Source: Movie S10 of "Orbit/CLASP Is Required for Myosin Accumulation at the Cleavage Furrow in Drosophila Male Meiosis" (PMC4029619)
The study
The authors film living primary spermatocytes from adult Drosophila testes, spread under mineral oil, and use fluorescent fusion proteins, drugs, mutants and RNAi to examine how microtubules, Orbit and contractile ring components behave during meiotic division.

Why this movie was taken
It belongs to a set in which cytokinesis-related genes were knocked down one at a time while Orbit was followed. Here double-stranded RNA against feo (the Drosophila PRC1 ortholog, a microtubule-associated protein) is expressed in spermatocytes using a bam-Gal4 driver. The single grey channel is GFP-Orbit fluorescence; there is no separate microtubule or membrane marker. One panel, wide-field fluorescence, meiosis I. Several cells are in the field; the caption says the bottom cell was used for the still images, but does not mark it. The methods give one image every 30 s; no clock or scale bar is visible in the frames seen. Many frames are repeats, and brightness and field differ between first and last frame, so whether this is one continuous recording is unsure.

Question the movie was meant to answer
Where is GFP-Orbit found during meiosis I when Feo is depleted, and does its distribution change over time?

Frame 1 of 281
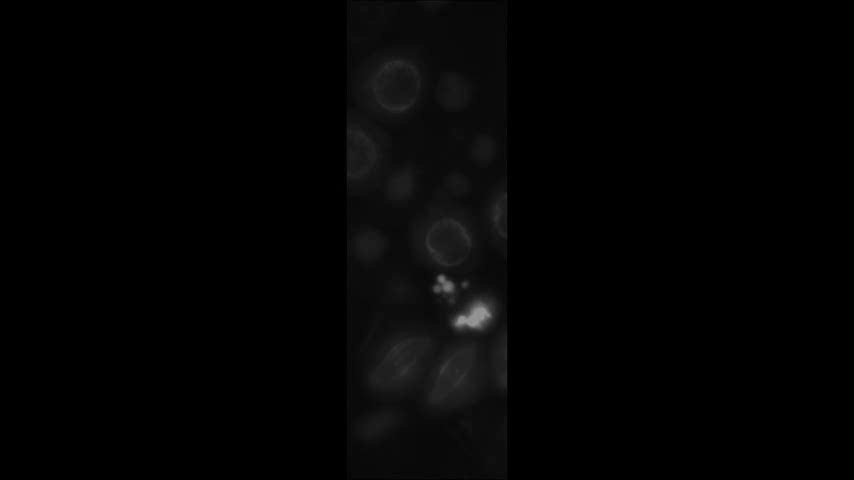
These are primary spermatocytes, large cells that build a meiosis I spindle, separate homologous chromosomes and then cleave. Orbit, the fly CLASP, binds microtubules and promotes their growth and stability. In dividing cells it is known to act at kinetochores and on spindle fibres, and later on the central spindle, the overlapping microtubules between the separating chromosome sets. Feo, like other PRC1 proteins, crosslinks antiparallel microtubules there and so helps position and sustain the cleavage furrow. Depleting Feo therefore asks whether Orbit can still reach the interior microtubules and the equator, or remains elsewhere, when that overlap is weakened. How complete the knockdown is cannot be judged here.

The cells are not synchronous. In several, GFP-Orbit outlines a large round body with a dim interior, most likely the nucleus of a cell that has not yet assembled a spindle. Two lower cells have entered division: Orbit lines tapered, spindle-shaped structures with curved outer edges and fainter fibres inside. The edges could be peripheral microtubules or the membranes that wrap the spindle in these cells; Orbit alone cannot separate them. Neither shows an equatorial band or furrow, so they are probably between prometaphase and early anaphase. The intensely bright clumps are probably debris or dying material rather than spindle-bound Orbit.

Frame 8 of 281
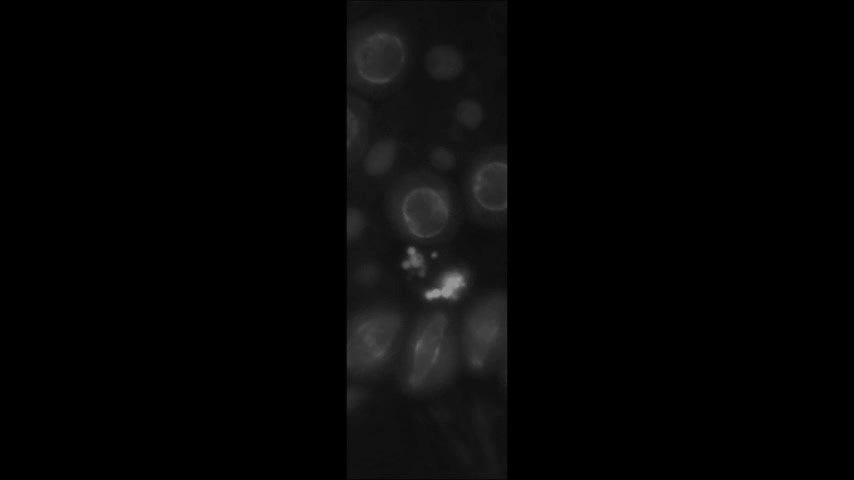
The dividing spermatocytes are still in the spindle stage, and none has begun to cleave. In the central one of the lower cells, GFP-Orbit now stands out as two stretches on opposite sides of the mid-spindle, with a weaker focus at one tapered end, probably a pole. This fits Orbit loading onto outer spindle microtubules, where CLASP could stabilise fibres, although the spindle-wrapping membranes remain possible. The two stretches do not meet in a band across the equator, so no central-spindle pool is visible yet. It is too early to say that Feo loss prevents one.

Only one new exposure separates this frame from the first; the frames between are copies, so they say nothing about whether the cells were still. Field, brightness and probably focus change together at that exposure, so the overall brightening is not evidence that Orbit accumulated, and even the sharper side stretches may partly reflect focus. A neighbouring dividing cell also shows a focus at one end, probably another pole. The undivided cells keep Orbit around intact-looking round nuclei, so they have not visibly entered division.

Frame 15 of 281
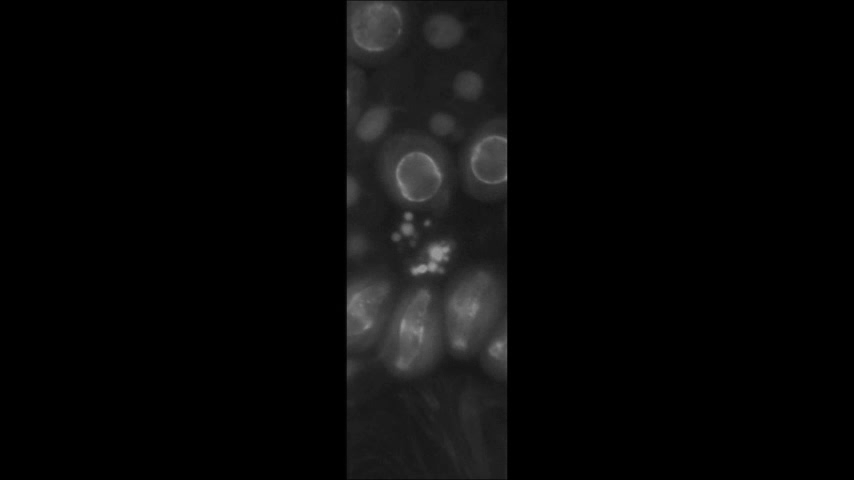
In the central dividing spermatocyte, GFP-Orbit now reaches inside the spindle as well as its edges: a weaker, uneven bridge joins the two side stretches across the mid-spindle, while a focus remains at one end. Orbit may be binding interior microtubules, either kinetochore fibres around the bivalents or an early central spindle; without a chromosome marker these cannot be told apart. If it is central spindle, Feo depletion has not fully excluded Orbit from it, but the bridge is not yet a compact equatorial band, and no furrow is visible.

The neighbouring cell shows a patchy mid-spindle cluster in addition to its probable pole, so interior Orbit is not unique to one cell. These changes all come in a single new exposure that also alters field, brightness and focus, so this interior pool may have been revealed rather than newly recruited. The undivided cells keep continuous Orbit rims around round nuclei, with no sign of entering division.

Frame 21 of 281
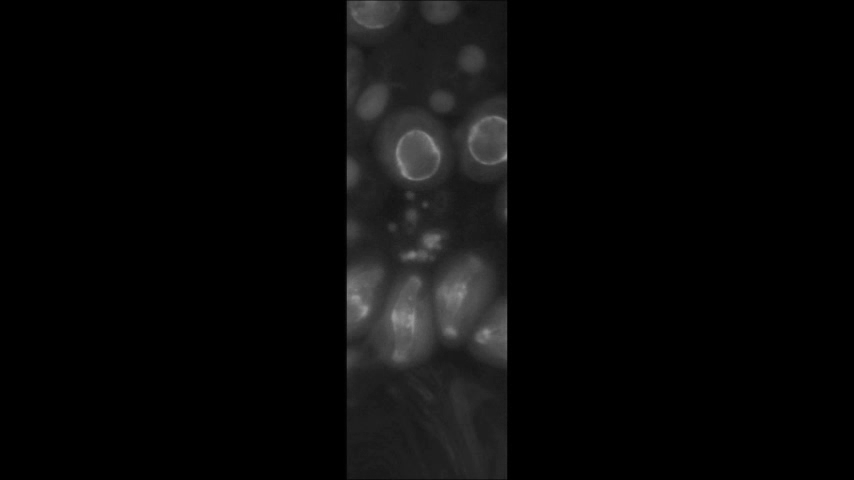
The dividing spermatocytes remain in the spindle stage, with Orbit concentrated in the middle of the spindle and weaker at its ends. In the central cell, GFP-Orbit now fills more of the space between the two side stretches, as a broad zone rather than a compact band. In the neighbour, faint streaks run from the mid-spindle patch toward the brighter pole and narrow as they go. That geometry favours Orbit on kinetochore fibres, probably reaching unseparated bivalents, over the early central spindle I left open before. CLASP is known from other cells to promote microtubule growth at kinetochores, which would suit this pattern. If so, the pattern does not yet test Feo, whose main role comes after anaphase begins.

No cell has a furrow. The field and focus jumped again, and the debris dimmed as well, so the fuller mid-zone is weak evidence for recruitment. The undivided cells keep intact Orbit-lined nuclei.

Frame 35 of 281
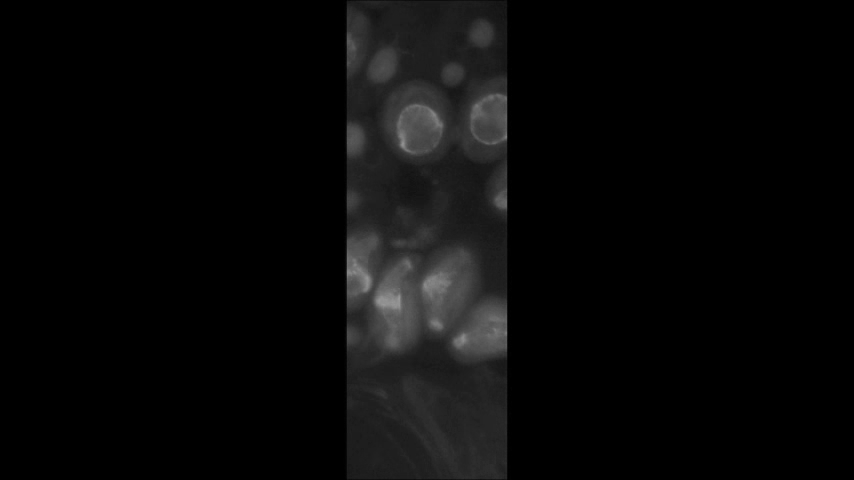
The central spermatocyte now concentrates Orbit in a band across its mid-spindle without having started anaphase. GFP-Orbit spans the interior between the two side stretches, first as a band with small puncta on its poleward side, then as a more compact block while the puncta fade. The poles stay the same distance apart to within a few percent, so the spindle is not elongating, and the band more likely marks fibres and kinetochores of unseparated bivalents, or the overlapping spindle envelope, than an anaphase central spindle. The debris dimmed out of view over the same two exposures, so a focal shift through the cell probably helps the band to stand out.

If so, this band does not test Feo, whose main role comes after anaphase begins.

The neighbour keeps a fan of fibres and a polar focus without a band, so the two cells differ in stage or in the plane seen. No furrow is visible. The undivided cells retain Orbit-lined nuclei, but in the nearest one the rim is now thickened at two roughly opposite sites, probably where separated centrosomes and their asters press on the envelope before division.

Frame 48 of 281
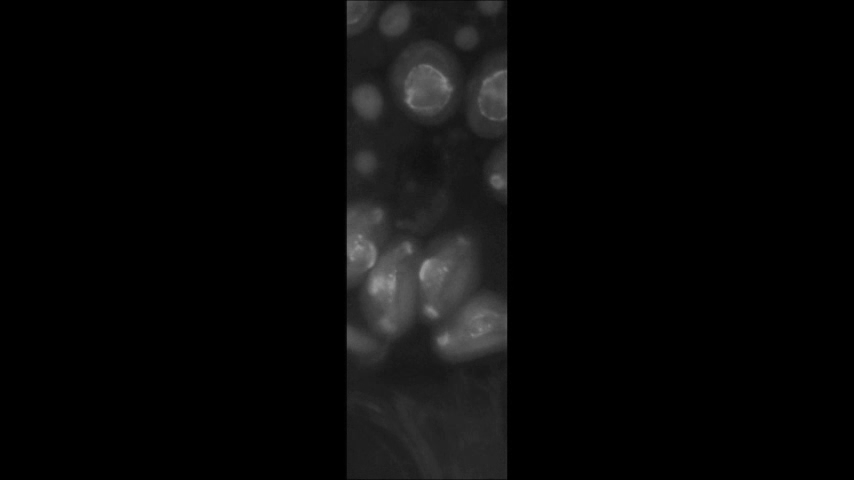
The dividing spermatocytes are still in prometaphase or metaphase, with Orbit probably on kinetochores and their fibres. In the central cell, the mid-spindle band has loosened into a mottled cluster with puncta instead of tightening, which also argues against a central spindle. The neighbour's fan has given way to a side crescent with discrete interior puncta, and Orbit marks foci at both its ends, probably the two poles. The dividing cell on the central cell's other side has a similar bright crescent curving around its own puncta, so these crescents recur and may be remnants of the nuclear envelope, which persists around the spindle in these cells (PMC5004606), or peripheral microtubule bundles. The poles have not separated and there is no furrow, so Feo's central-spindle role is untested. The puncta appeared with a shift in field and probably focus, so they may have been revealed rather than newly formed.

The uppermost full cell seems to be approaching division: its Orbit-lined nuclear rim becomes more angular and dented, and its two opposite bright sites sharpen. These are probably separated asters pressing on the envelope, which has not visibly broken down.

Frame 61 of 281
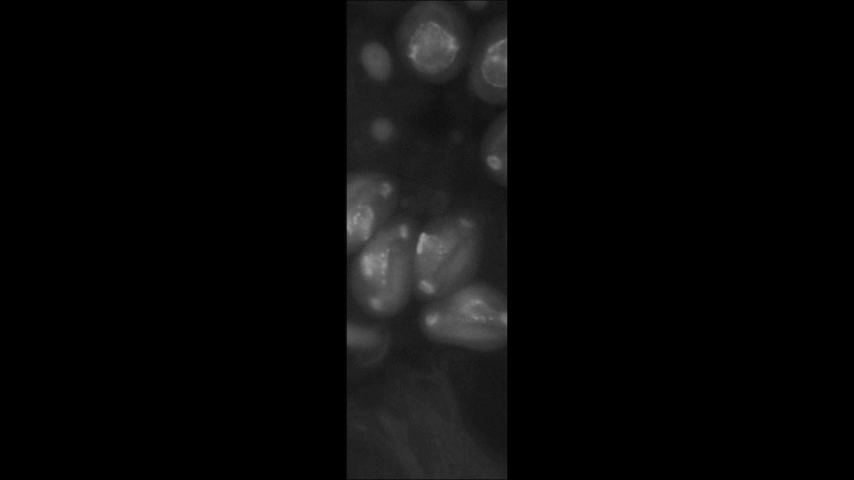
The dividing spermatocytes still look prometaphase-like, with Orbit probably on kinetochores that have not gathered at the equator. In the central cell, GFP-Orbit puncta form a row running roughly along the pole-to-pole direction beside a diffuse patch, and the lower neighbour develops a similar row between its two polar foci. Unaligned kinetochores would give this spread; spots along a microtubule bundle could too. This strengthens the pre-anaphase reading, so Feo's central-spindle role is still untested.

In the adjoining cell, the side crescent straightens into a short bar while its poles stay in place. Orbit is probably on a microtubule bundle or residual nuclear membrane being pulled taut at the spindle's edge.

The upper cell comes closer to division: its nuclear rim fades and becomes more broken, while the two opposite sites remain bright and spiky, supporting paired asters. Envelope breakdown may be near, though focus also shifted. No cell shows a furrow.

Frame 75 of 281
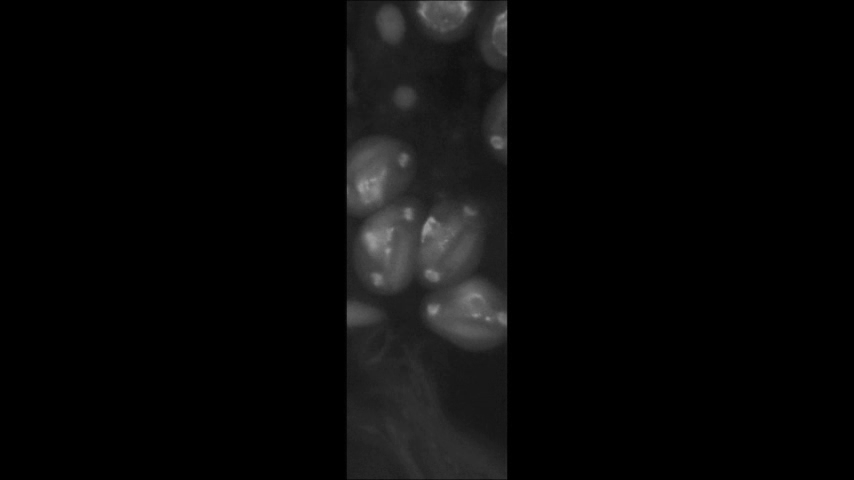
The dividing spermatocytes remain before anaphase, probably in prometaphase, with two-pole spindles whose interior Orbit is still rearranging. In the central cell and its lower neighbour, the rows of small GFP-Orbit puncta give way to fewer, larger spots. Kinetochores shifting as bivalents are pulled between poles could produce this, although much of the change comes with shifts in field and probably focus. The central cell's poles come about 5% closer together, so its spindle is if anything shortening rather than elongating. Several foci look like small rings or doublets, suggesting that Orbit surrounds the centrosomes or marks their centrioles.

In the adjoining cell, the Orbit bar becomes a pointed, frayed patch, first slightly, then clearly. A microtubule bundle splaying or residual nuclear membrane being pulled toward a pole would fit.

The upper cell keeps a nuclear boundary between its two bright sites, but the rim is now scalloped and spotted and the interior is bright, so it is still moving toward division. In these spermatocytes the envelope is known to open mainly near the poles and persist around the spindle (PMC5004606), so complete loss of the rim is not to be expected. With no equatorial band or furrow, Feo's later role remains untested.

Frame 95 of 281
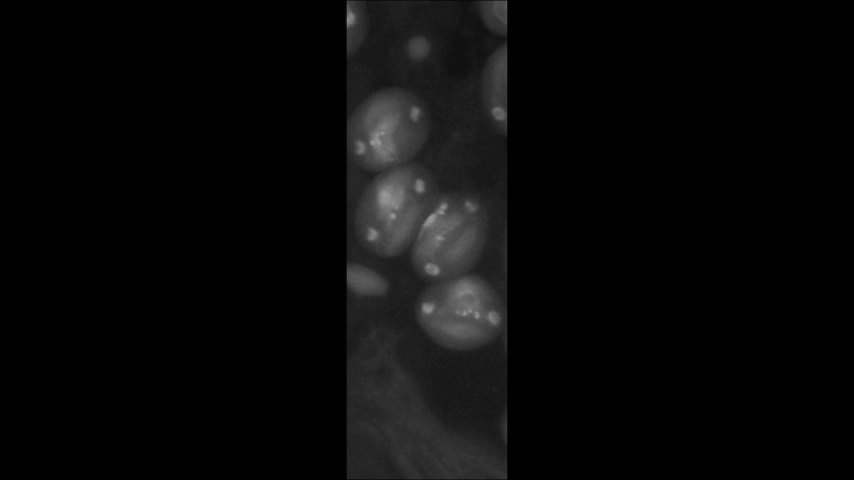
The dividing spermatocytes have rounded up and remain in what looks like prometaphase, with kinetochores probably still being moved along the spindles rather than gathered at the equator. The once tapered cells are now nearly oval. Over this interval the central cell's axis turns by nearly 20 degrees and its poles come about 5% closer. Rounding at division onset, as in many dividing cells, would explain the shape and could let the spindle shorten or tilt, the reverse of anaphase elongation.

In the lower neighbour, the few larger GFP-Orbit spots near one pole give way to a row of four or five small puncta reaching back toward mid-spindle. In the cell above the central one, the second pole comes into view and several puncta cluster closer to it than to the equator. Poorly aligned bivalents being pulled by unbalanced attachments would explain this, and CLASP is known in other cells to regulate kinetochore-microtubule growth. The central cell keeps a diffuse patch with fewer distinct puncta, and focus shifts may contribute in all three.

In the adjoining cell, the frayed patch narrows into an edge strand with beads trailing toward one pole, favouring a microtubule bundle or stretched nuclear membrane under tension.

No equatorial band or furrow has formed, so Feo's later role is still untested. The undivided upper cell has left the field.

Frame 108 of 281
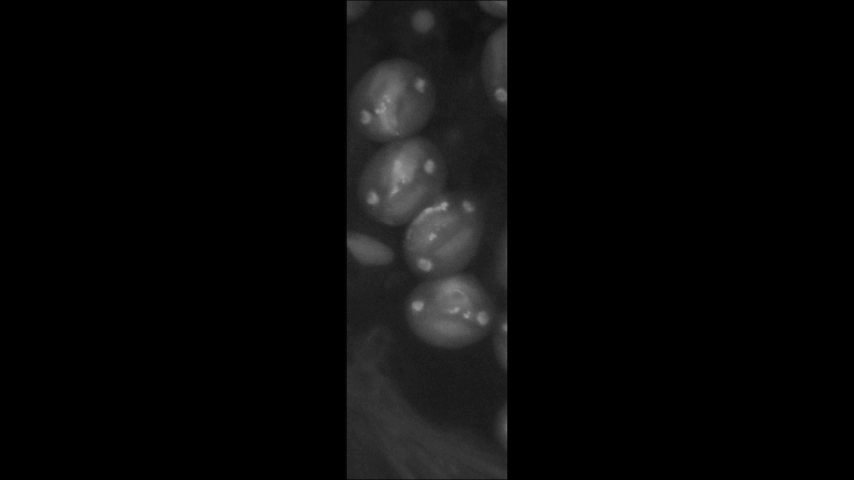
The spermatocytes are still in a prometaphase-like state, with Orbit-marked structures moving inside spindles that are not elongating. In the central cell, the round GFP-Orbit spot beside the diffuse patch becomes a short streak pointing toward the nearer pole, and small puncta appear between it and the patch. A kinetochore being drawn poleward, with Orbit extending along its fibre, would explain this. The streak arises in a single step, so a bundle tilting into focus is also possible. This cell's pole-to-pole axis turns progressively by roughly 15 degrees at constant spacing; the whole cell may be rolling against its neighbours.

In the adjoining cell, the edge strand becomes a more continuous beaded arc reaching close to one pole, while an interior spot persists. Orbit on a curved peripheral bundle or the spindle envelope remains likely. The lower neighbour's row shortens to about three puncta, still nearer one pole, so alignment has not visibly improved.

With no equatorial band or furrow, Feo's later role remains untested.

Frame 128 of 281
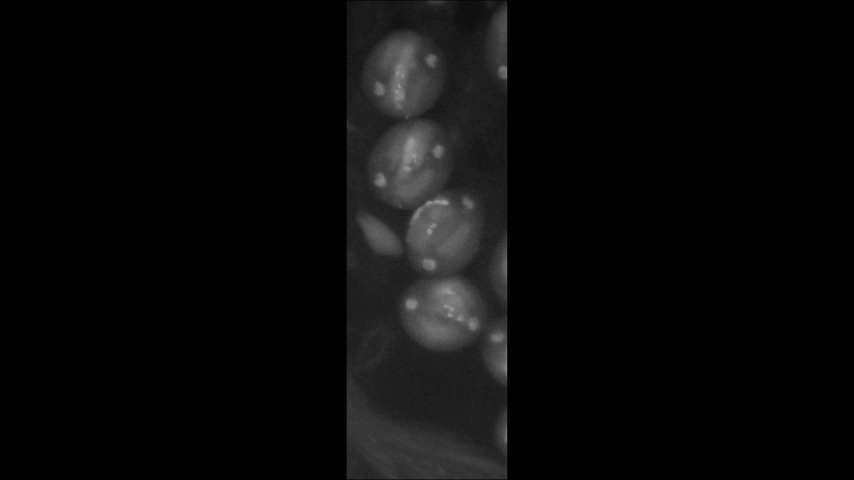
The spermatocytes are still before anaphase, but the topmost cell now looks closer to alignment. Its GFP-Orbit puncta, clustered beside one pole, progressively spread sideways into a row crossing the pole-to-pole axis, overlying a diffuse band that ends at the cell edge. If they are kinetochores, bivalents are probably shifting on their fibres toward a plate. The row is still oblique and nearer one pole, so this is not a finished metaphase plate, and the band could also be membrane.

In the central cell, the poleward streak persists, then shortens into puncta at the end of the patch, so the poleward kinetochore movement I suggested was not sustained. The lower neighbour's row briefly gains spots, then loosens, still biased to one pole. In the adjoining cell, the peripheral arc becomes smoother while its interior spot resolves into a few puncta, so the two probably mark different structures.

Poles have not separated further, and no cell has a furrow; Feo's later role remains untested.

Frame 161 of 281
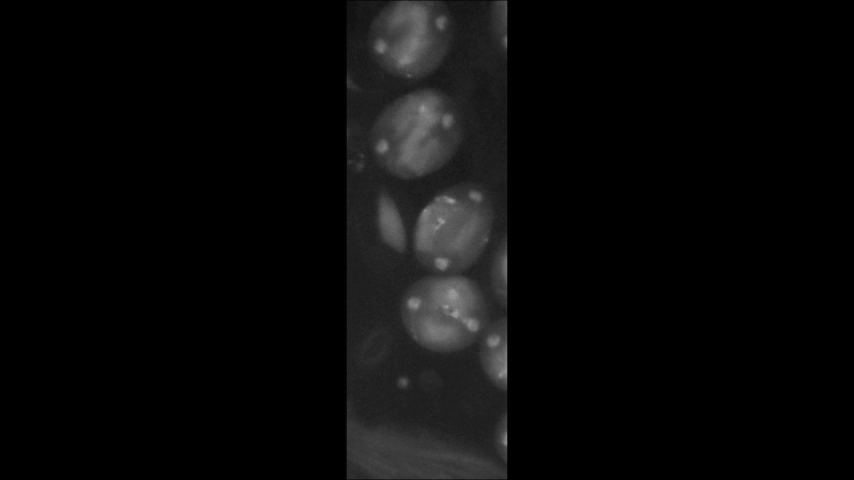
The two upper spermatocytes may be leaving the prometaphase-like state, while the two lower cells stay in it. In the central cell, GFP-Orbit puncta fade early, leaving a diffuse mid-spindle band that later broadens and loses contrast, with one small spot beyond it. The topmost cell's puncta fade, partly return, then blur into a patchy band, undoing the sideways row I took as approaching alignment.

Late in the interval, both cells' poles separate by roughly a tenth or less. Orbit leaving kinetochores as anaphase elongation starts would fit, but these small increases could be tilt. Their poles stay sharp, as do the lower cells' puncta, so general defocus is unlikely, though kinetochores may have moved out of the focal plane.

In the adjoining cell, the peripheral arc breaks into fragments, as if a bundle or envelope remnant were coming apart, while its interior puncta join into a short bent strand. The lower neighbour's puncta form a chain to one pole, probably along a kinetochore fibre.

No equatorial Orbit band or furrow is clear, so Feo's later role remains untested.

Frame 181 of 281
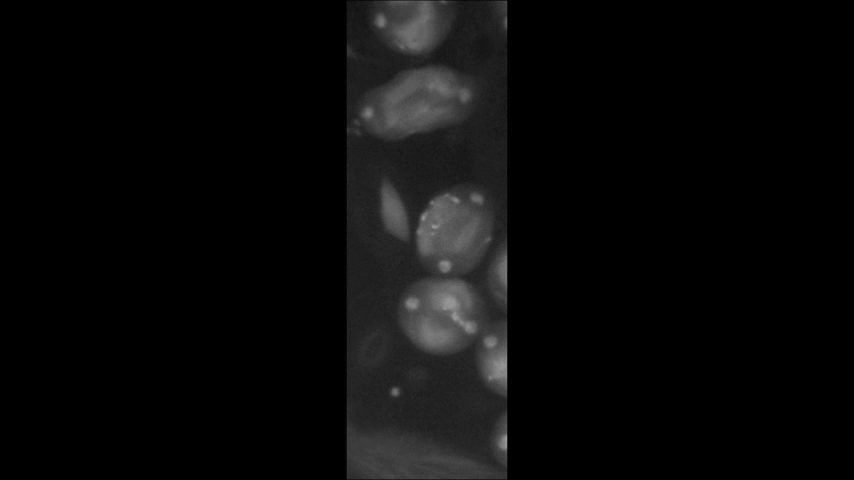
The central spermatocyte has entered anaphase, probably anaphase B, in which sliding and growing microtubules drive the poles apart. Its Orbit-marked poles separate by about 40% over three successive steps, and the cell stretches and narrows along the same axis. That is too much for the tilt I allowed for earlier, and the lower cells' pole spacing is unchanged.

Meanwhile, the diffuse mid-spindle GFP-Orbit resolves into long strands along the pole-to-pole axis, flanking a dimmer interior, and the small spot near one pole fades. Orbit is probably on elongating peripheral microtubules or spindle-wrapping membranes. No compact equatorial band has formed, and the uneven, slightly indented outline is not yet a clear furrow. Feo's central-spindle role is now becoming testable, but this may simply be too early for a band.

The topmost cell's poles barely separate before one leaves the field, so its anaphase onset is unsupported. The lower cells remain prometaphase-like: one keeps its chain of Orbit puncta to a pole, while the other's bent strand breaks back into puncta.

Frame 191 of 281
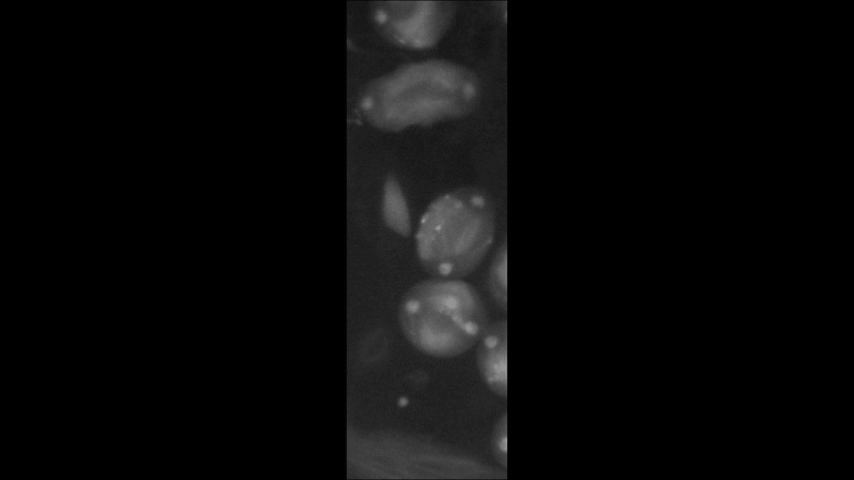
The central spermatocyte is still in anaphase, but its elongation is slower: the Orbit-marked poles move apart by about 5% in the single new exposure here, similar to the last exposure before it and well below the roughly 15% per exposure at anaphase onset. The sliding and growth that push the poles apart may be past their fastest phase, though the far pole also blurs, so tilt could hide some of the separation.

The cell's edge on one side becomes more sharply notched between the poles, nearer one than the other, while the opposite side stays rounded. This could be the start of one-sided furrowing or just cortical buckling. GFP-Orbit remains in two long strands flanking a dimmer interior, and its brighter patch near the blurred pole fades, perhaps through focus. The strands have not converged into an equatorial band, which would fit a weakened central spindle after Feo loss, but a later band remains possible.

The lower cells' pole spacing holds, so they remain before anaphase. One's puncta chain blurs into a smoother streak still reaching its pole; the other's peripheral Orbit fragments dim.

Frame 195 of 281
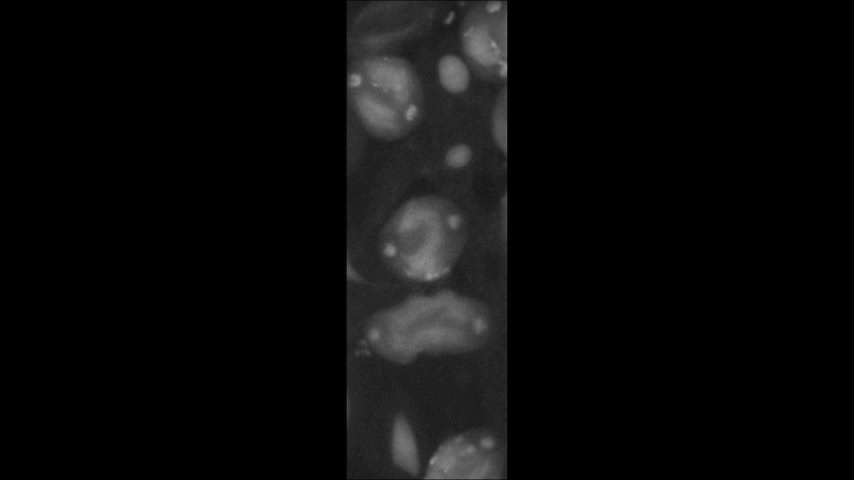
The central spermatocyte continues late anaphase, and its poles separate by only another few percent, but this is a single new exposure and too short to say that elongation is ending. The cell now bends: its notch deepens slightly while the opposite edge gains a bump and a shallow dip beside it, instead of staying rounded. Its waist hardly narrows, so this could be weak, uneven cortical contraction or just buckling, and I would not call it a working furrow. GFP-Orbit still runs in two long, now more curved strands flanking a dim core, with no equatorial band, which fits poorly organised central-spindle microtubules after Feo loss.

The field has been recentred on the same cells, and the topmost cell returns with both poles visible. It is still round, and its poles are only about 5% farther apart than when both were last in view, so it has not clearly begun anaphase elongation. Its Orbit forms a broad hooked band between the poles, probably spindle fibres or membranes around unseparated bivalents. A newly visible cell's polar Orbit resolves into doublets, probably the paired centrioles of each centrosome: Orbit is known to line spermatocyte centrioles, which are paired in meiosis I (PMC8015252).

